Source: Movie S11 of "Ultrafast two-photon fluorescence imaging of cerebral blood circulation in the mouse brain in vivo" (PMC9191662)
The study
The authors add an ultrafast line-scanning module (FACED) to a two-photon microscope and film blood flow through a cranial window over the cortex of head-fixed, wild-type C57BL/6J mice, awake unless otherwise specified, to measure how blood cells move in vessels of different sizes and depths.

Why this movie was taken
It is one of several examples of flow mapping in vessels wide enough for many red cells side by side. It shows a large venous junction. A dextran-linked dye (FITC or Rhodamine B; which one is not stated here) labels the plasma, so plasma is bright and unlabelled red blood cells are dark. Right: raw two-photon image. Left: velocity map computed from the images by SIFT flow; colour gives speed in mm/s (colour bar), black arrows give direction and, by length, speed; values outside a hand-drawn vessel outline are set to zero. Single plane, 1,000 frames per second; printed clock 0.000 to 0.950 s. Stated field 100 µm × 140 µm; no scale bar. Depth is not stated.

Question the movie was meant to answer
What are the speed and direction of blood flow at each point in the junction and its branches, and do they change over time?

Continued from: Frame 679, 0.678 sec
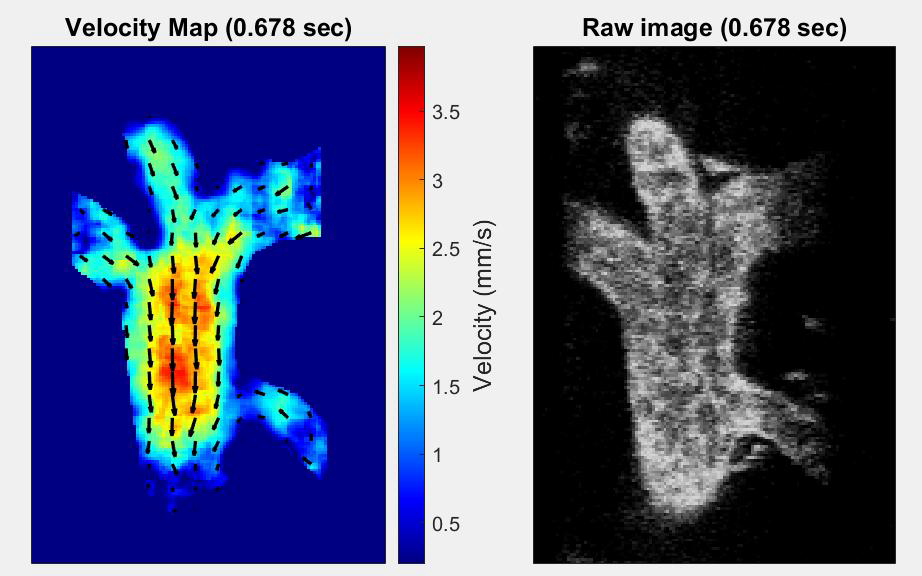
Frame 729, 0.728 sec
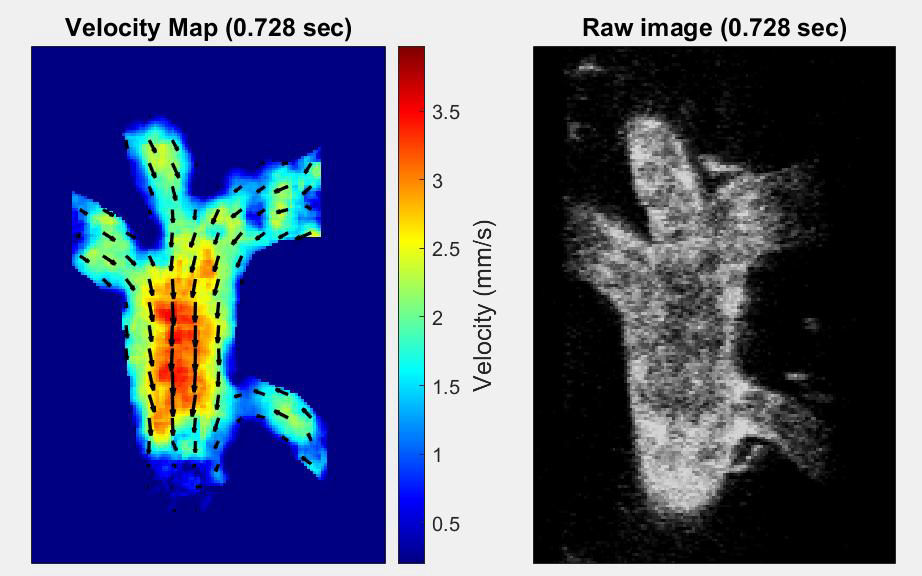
The junction reaches a low and recovers, with drainage direction and vessel outline unchanged. Flow is weakest around 0.69–0.70 s, when the trunk's core averages about 2.75–2.8 mm/s. By 0.728 s the core is back to about 3 mm/s, and the red-cell texture has gained about 0.3 mm/s in the upper tributary and 0.1–0.15 mm/s in the left tributary and side branch, while the right-hand tributary changes little.

Separate vessels carrying different cells slow and recover together, so driving pressure is changing. This low follows the one near 0.57–0.58 s by about 0.12 s, in step with the earlier lows, which supports a cardiac pulse even without a heartbeat recording.

By 0.728 s densely packed red cells fill the trunk core down to the side-branch inlet, ahead of them a plasma-rich trunk end and beside them a cell-poor right-wall lane. Tributaries probably deliver cells in uneven batches, on top of a trunk end that is always brighter than the core. The dark streak seen at 0.678 s fades from single frames, though a faint line remains there on average.

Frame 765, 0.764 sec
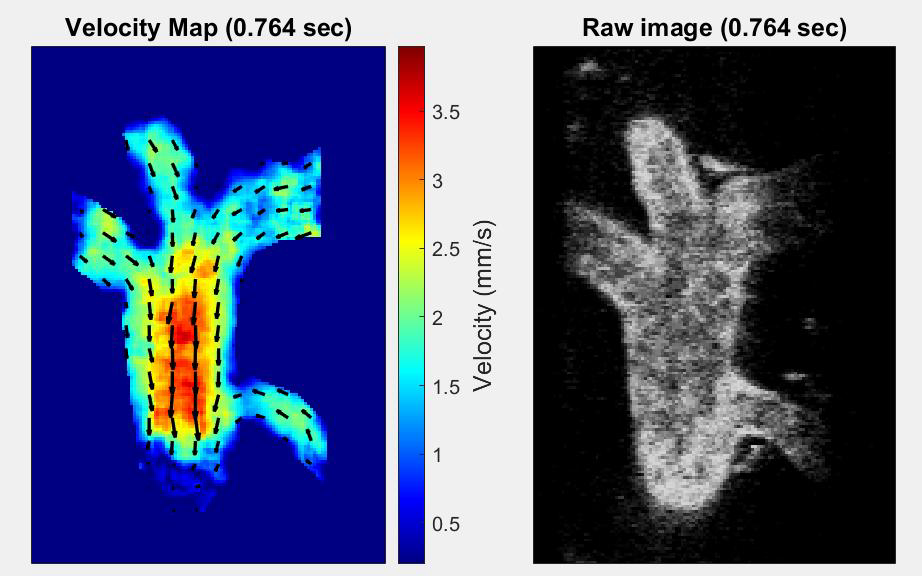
The rebound reaches its crest and holds. The trunk's core average stays near 3–3.05 mm/s from about 0.74 to 0.76 s, its strongest so far, ending as a long fast band down to the side-branch inlet. The red-cell texture in the left and upper tributaries peaks with it at about 2.1–2.2 mm/s. The inner stream of the right-hand tributary reaches about 3–3.3 mm/s where it turns into the trunk at 0.740–0.746 s and then drops to roughly 2.8 mm/s, while the side branch stays level. Direction and vessel outline are unchanged.

This crest follows the one near 0.63 s by about 0.12 s, again shared by trunk and feeders, so it continues the probable cardiac rhythm; the right-hand tributary simply turns down a little earlier.

The dense red-cell batch seen at 0.728 s had lost its sharp front 6 ms later, as expected when axial cells advance about 20 µm. By 0.764 s a darker, cell-rich tongue enters the trunk end, while cell-poor plasma lines the wall just beyond the side-branch inlet. The side branch probably feeds that plasma lane, flowing beside the core with little mixing.

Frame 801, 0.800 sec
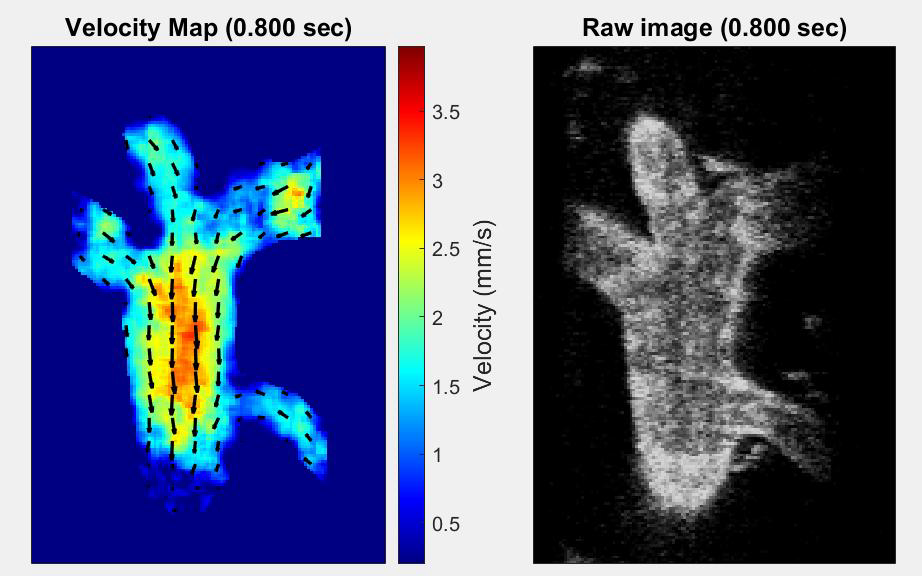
Flow through the junction is falling again, with drainage direction and vessel outline unchanged. The trunk's core average drops steadily from about 3.0 to 2.7 mm/s, and its fastest parts ease to 2.8–3.2 mm/s. The red-cell texture in the upper and left tributaries slows by about 0.25 mm/s and in the side branch slightly.

A decline shared by trunk and feeders, again about a tenth of a second after the last, fits the falling phase of a weak cardiac pulse, though no heartbeat was recorded. The map shows the outer right-hand tributary quickening to about 2.5–2.8 mm/s and its inner part staying near 1–1.5 mm/s, but the cells themselves move at about 2.3 and 2 mm/s, the outer ones slowing a little. That contrast is therefore a mapping fault in dim texture.

Plasma fills the side-branch mouth at 0.770 s, but darker, cell-rich blood occupies it by 0.800 s. Such swaps last only a few milliseconds, as expected from passing groups of cells. Dense cells again fill the trunk above a plasma-rich end, resembling 0.728 s and supporting uneven delivery.

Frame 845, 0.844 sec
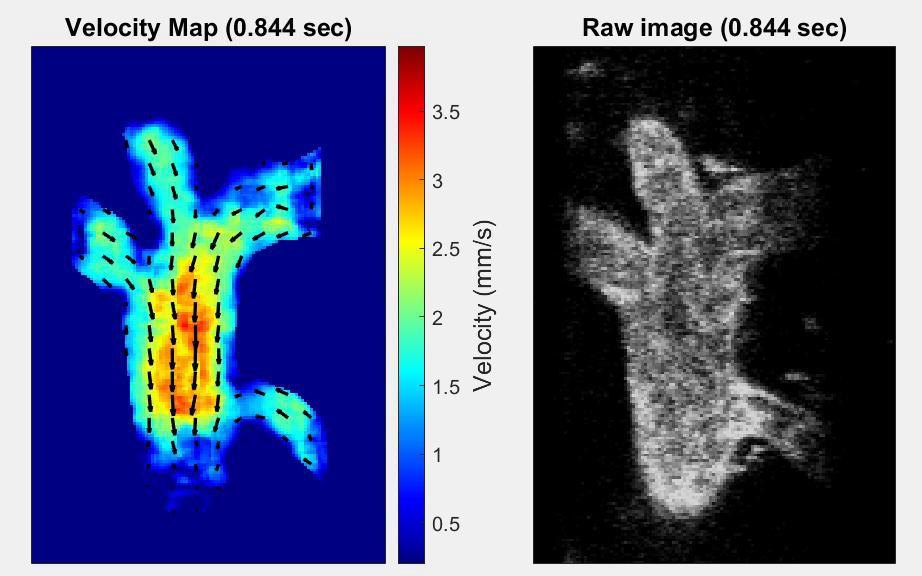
Flow bottoms out and starts to recover, while drainage direction and vessel outline stay unchanged. The trunk's core average stays near its low of about 2.65–2.75 mm/s through 0.80–0.83 s, when the fast core breaks into patches of roughly 2.7–3 mm/s, and reaches about 2.8 mm/s by 0.844 s. The side branch quickens with it, by about 0.15 mm/s, while the upper and left tributaries have only just stopped slowing.

This low follows the one near 0.69–0.70 s by about 0.11–0.12 s, so the lows as well as the crests now recur at a heartbeat-like spacing. A weak cardiac pulse is well supported, although no heartbeat was recorded. The fast patch mapped in the outer right-hand tributary disappears, leaving values below 1 mm/s at its dim edge, so that contrast was probably failed tracking.

Single frames show dark, cell-sized gaps in the plasma lane along the right trunk wall, probably red cells passing through it; the lane itself persists on average. A darker, cell-rich streak occupies the axis below the confluence, continuing the dark core of the upper tributary.

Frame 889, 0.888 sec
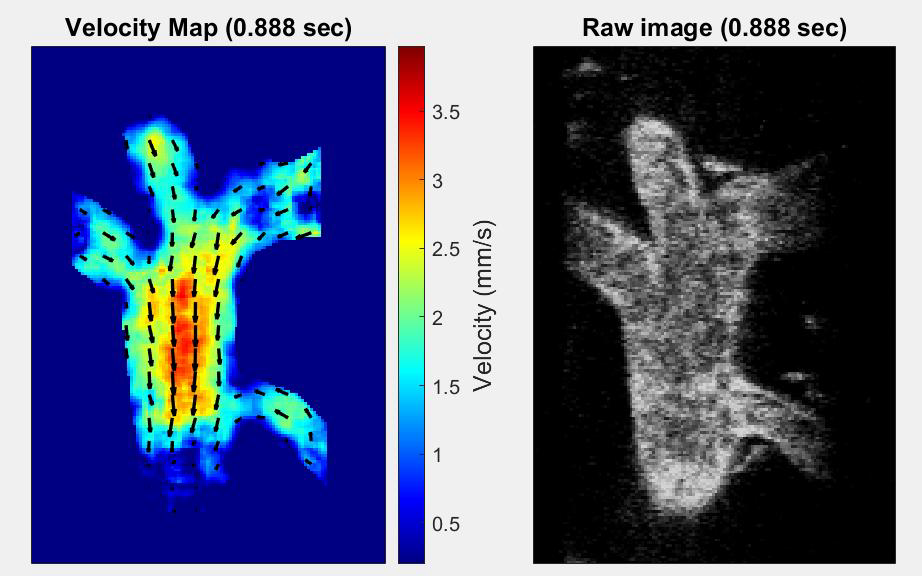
Flow completes its recovery and reaches a lower crest than the previous one, with drainage direction and vessel outline unchanged. The trunk's core average rises to about 2.85 mm/s by 0.87–0.888 s, with a long band of about 3.3–3.5 mm/s through mid-trunk at 0.872–0.880 s. The red-cell texture in the upper tributary gains about 0.1 mm/s and in the left tributary slightly less, while the side branch stays level. Values below 1 mm/s in the right-hand tributary are mapping faults, as its cells keep moving at roughly 1.8–2.5 mm/s.

This crest follows that near 0.75 s by about 0.12–0.13 s and completes a series running since about 0.18 s with a mean spacing near 0.117 s, or roughly 515 beats per minute. Trunk and feeders rise and fall together by only about 4–5% either side of their mean, a weak pulse that is probably cardiac.

The right-wall plasma lane splits into clumps by 0.880 s, probably as red cells enter it. By 0.888 s a cell-poor streak extends downstream from the fork between the left and upper tributaries. Their wall plasma layers probably meet there and are carried inward along the boundary between streams.

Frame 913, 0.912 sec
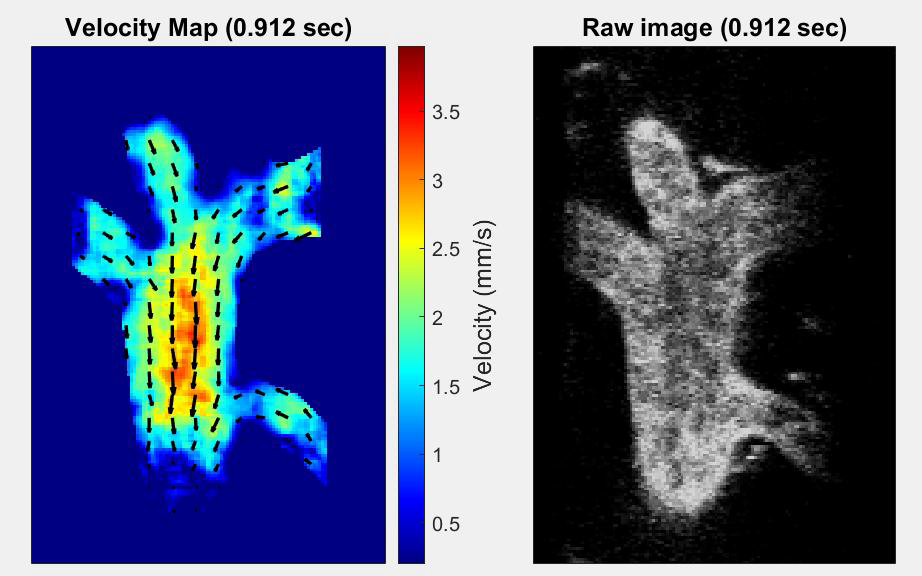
Flow is easing after its crest, while drainage direction and vessel outline stay unchanged. The trunk's core average drops from about 2.85 to 2.65 mm/s, and the fast core breaks into patches of about 3–3.2 mm/s by 0.912 s. The upper and left tributaries and the side branch also slow slightly, and the confluence slips on its right-hand side, so a small fall in driving pressure is likely. If the pulse of about 0.12 s continues, flow should bottom out near 0.93 s. The inner right-hand tributary's mapped speed recovers from below 1 to about 1.5–2 mm/s within a few milliseconds, which supports failed tracking there at 0.888 s.

The cell-poor streak from the left–upper fork is less distinct in single frames, although a faint bright seam stays there on average. By 0.912 s a darker, cell-rich axial stream borders brighter blood on the trunk's left side, the blood supplied by the left tributary, again suggesting tributary streams of unequal hematocrit flowing side by side. The right-wall plasma lane is briefly interrupted by passing cells, and plasma again fills the side-branch mouth.

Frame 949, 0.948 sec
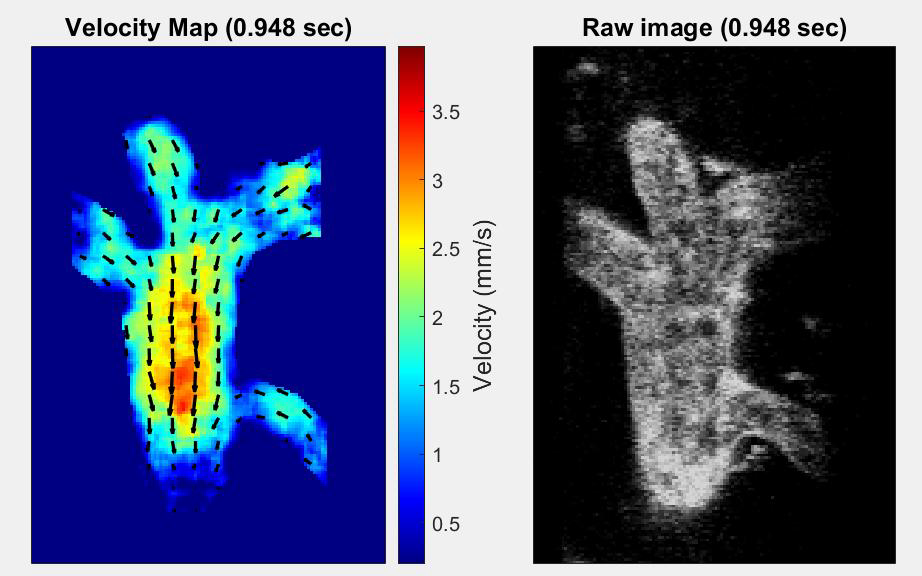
Flow bottoms out in the trunk, with drainage direction and vessel outline unchanged. The core average falls to about 2.6–2.7 mm/s by 0.924 s and stays there to 0.948 s, although a local patch of about 3.3 mm/s appears in its lower-middle part as the lower trunk begins to recover. The red-cell texture in the side branch slows from about 1.85 to 1.65 mm/s, while the upper, left and inner right-hand tributaries stay near 1.9 mm/s.

This low arrives close to the predicted 0.93 s, about 0.12 s after the one near 0.81 s, so the probable cardiac pulse continues to the end of the record. The single fast patch would suggest otherwise, but it covers little of the core.

Cell-poor plasma forms a nearly continuous right-wall lane by 0.930 s, then becomes clumpy as darker, cell-rich patches occupy the adjoining core, again suggesting uneven cell delivery. Over about a second, the junction maintains convergent, mostly side-by-side flow with a small, regular fluctuation in speed shared by the trunk and its feeders.

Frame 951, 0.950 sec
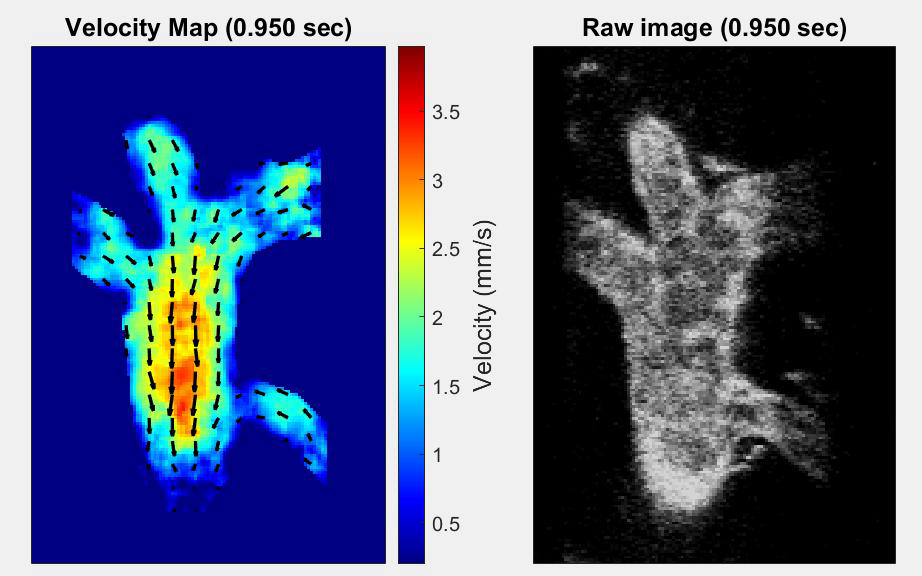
The junction keeps draining steadily, with the same drainage direction and outline. Speeds barely change: the lower-middle trunk still peaks near 3.3 mm/s, while the core as a whole remains near the low of its cycle. Two milliseconds is too short to add anything on a cardiac rhythm.

The interval is short enough to follow the blood itself. A pair of dark, roughly cell-sized patches below the confluence, probably single red cells or small groups, and the plasma-rich band just upstream of them move about 5.5 µm down the trunk. That is about 2.75 mm/s, agreeing well with the map. The plasma lane on the right wall shifts somewhat less, about 4.4 µm, as expected where wall drag slows flow.

A darker, cell-rich tongue is also pushing into the plasma-filled trunk end, where the texture advances about 4.5 µm, or 2.25 mm/s, although mapped speed there stays below 1 mm/s. Blood is flowing on through the end, and the map, not the blood, falls short there.

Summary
This cortical venous junction gathers blood leaving the capillary bed: three tributaries merge into one trunk about 30 µm wide, and a side branch joins downstream as a fourth tributary. Drainage direction and vessel outline stayed constant from 0.000 to 0.950 s. Red cells moved at roughly 1.8–2.4 mm/s near the middle of the feeders, about 3 mm/s along the trunk axis (local map peaks near 3.5) and about 1.4–1.7 mm/s within a few micrometres of the walls, as expected from viscous drag.

Flow pulsed weakly and regularly. Trunk highs came near 0.18, 0.29, 0.41, 0.52, 0.63, 0.75 and 0.88 s, with lows near 0.24, 0.35, 0.475, 0.57, 0.70, 0.81 and 0.93 s, a mean interval near 0.117 s (about 515 per minute). The upper, left and right-hand tributaries and the side branch took part nearly in step, each changing by about 4–5% either side of its mean. This is probably the heartbeat, though no heartbeat was recorded.

Cell-rich streams and a cell-poor lane along the right wall kept their places throughout, so the tributaries' blood runs side by side.

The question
The movie answers the question well for the trunk. Direction is clear and never reverses: the three main feeders and the side branch run into the trunk at every time. The fast axis and slower walls in the map agree with the movement of the red cells, for example about 2.75 mm/s at 0.948–0.950 s.

Speed changes over time, but mostly by a few percent and together in all branches. Individual fast patches in the map, and the way they wander along the trunk, are less trustworthy than averages over the core. The map also reads too low in the dim outer right-hand tributary and at the trunk end, where cells still move at about 2–2.8 mm/s while the map mostly shows below 1 mm/s. The trunk probably leaves the focal plane at its rounded end.

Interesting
1. A heartbeat-like pulse survives into the venous junction. Tributaries flowing in different directions speed up together, which brain motion could not produce, and the vessel moved by less than 0.2 µm. In other awake, head-fixed mice, heart-rate fluctuations run at 7–13 Hz [PMC6893036]. Confidence in the rhythm is fairly high, and in its cardiac origin moderate, because the record holds only about eight cycles. Simultaneous ECG and a nearby arteriole would test it.

2. The merged blood stays layered. Every stretch of about a tenth of a second shows the same pattern across the trunk: brighter blood below the left tributary, a dark cell-rich stream continuing from the upper tributary, a faint bright seam, a second dark line and a bright right-wall lane. Tributaries probably deliver unequal hematocrits that do not mix. Gaps in the wall lane last only a few milliseconds and are probably passing red cells. The straight second line could partly reflect uneven scanning. Labelling red cells and imaging several depths would test this.

3. The trunk end is always brighter than the core upstream, while denser batches of red cells pass through it (0.728, 0.800 and 0.950 s). The steady brightness probably reflects the focal plane cutting a cell-poor layer near the wall as the vessel tilts; the batches suggest uneven delivery or loose aggregation. Confidence is moderate for both. Volumetric imaging and tracking labelled cells back into each feeder would separate these.

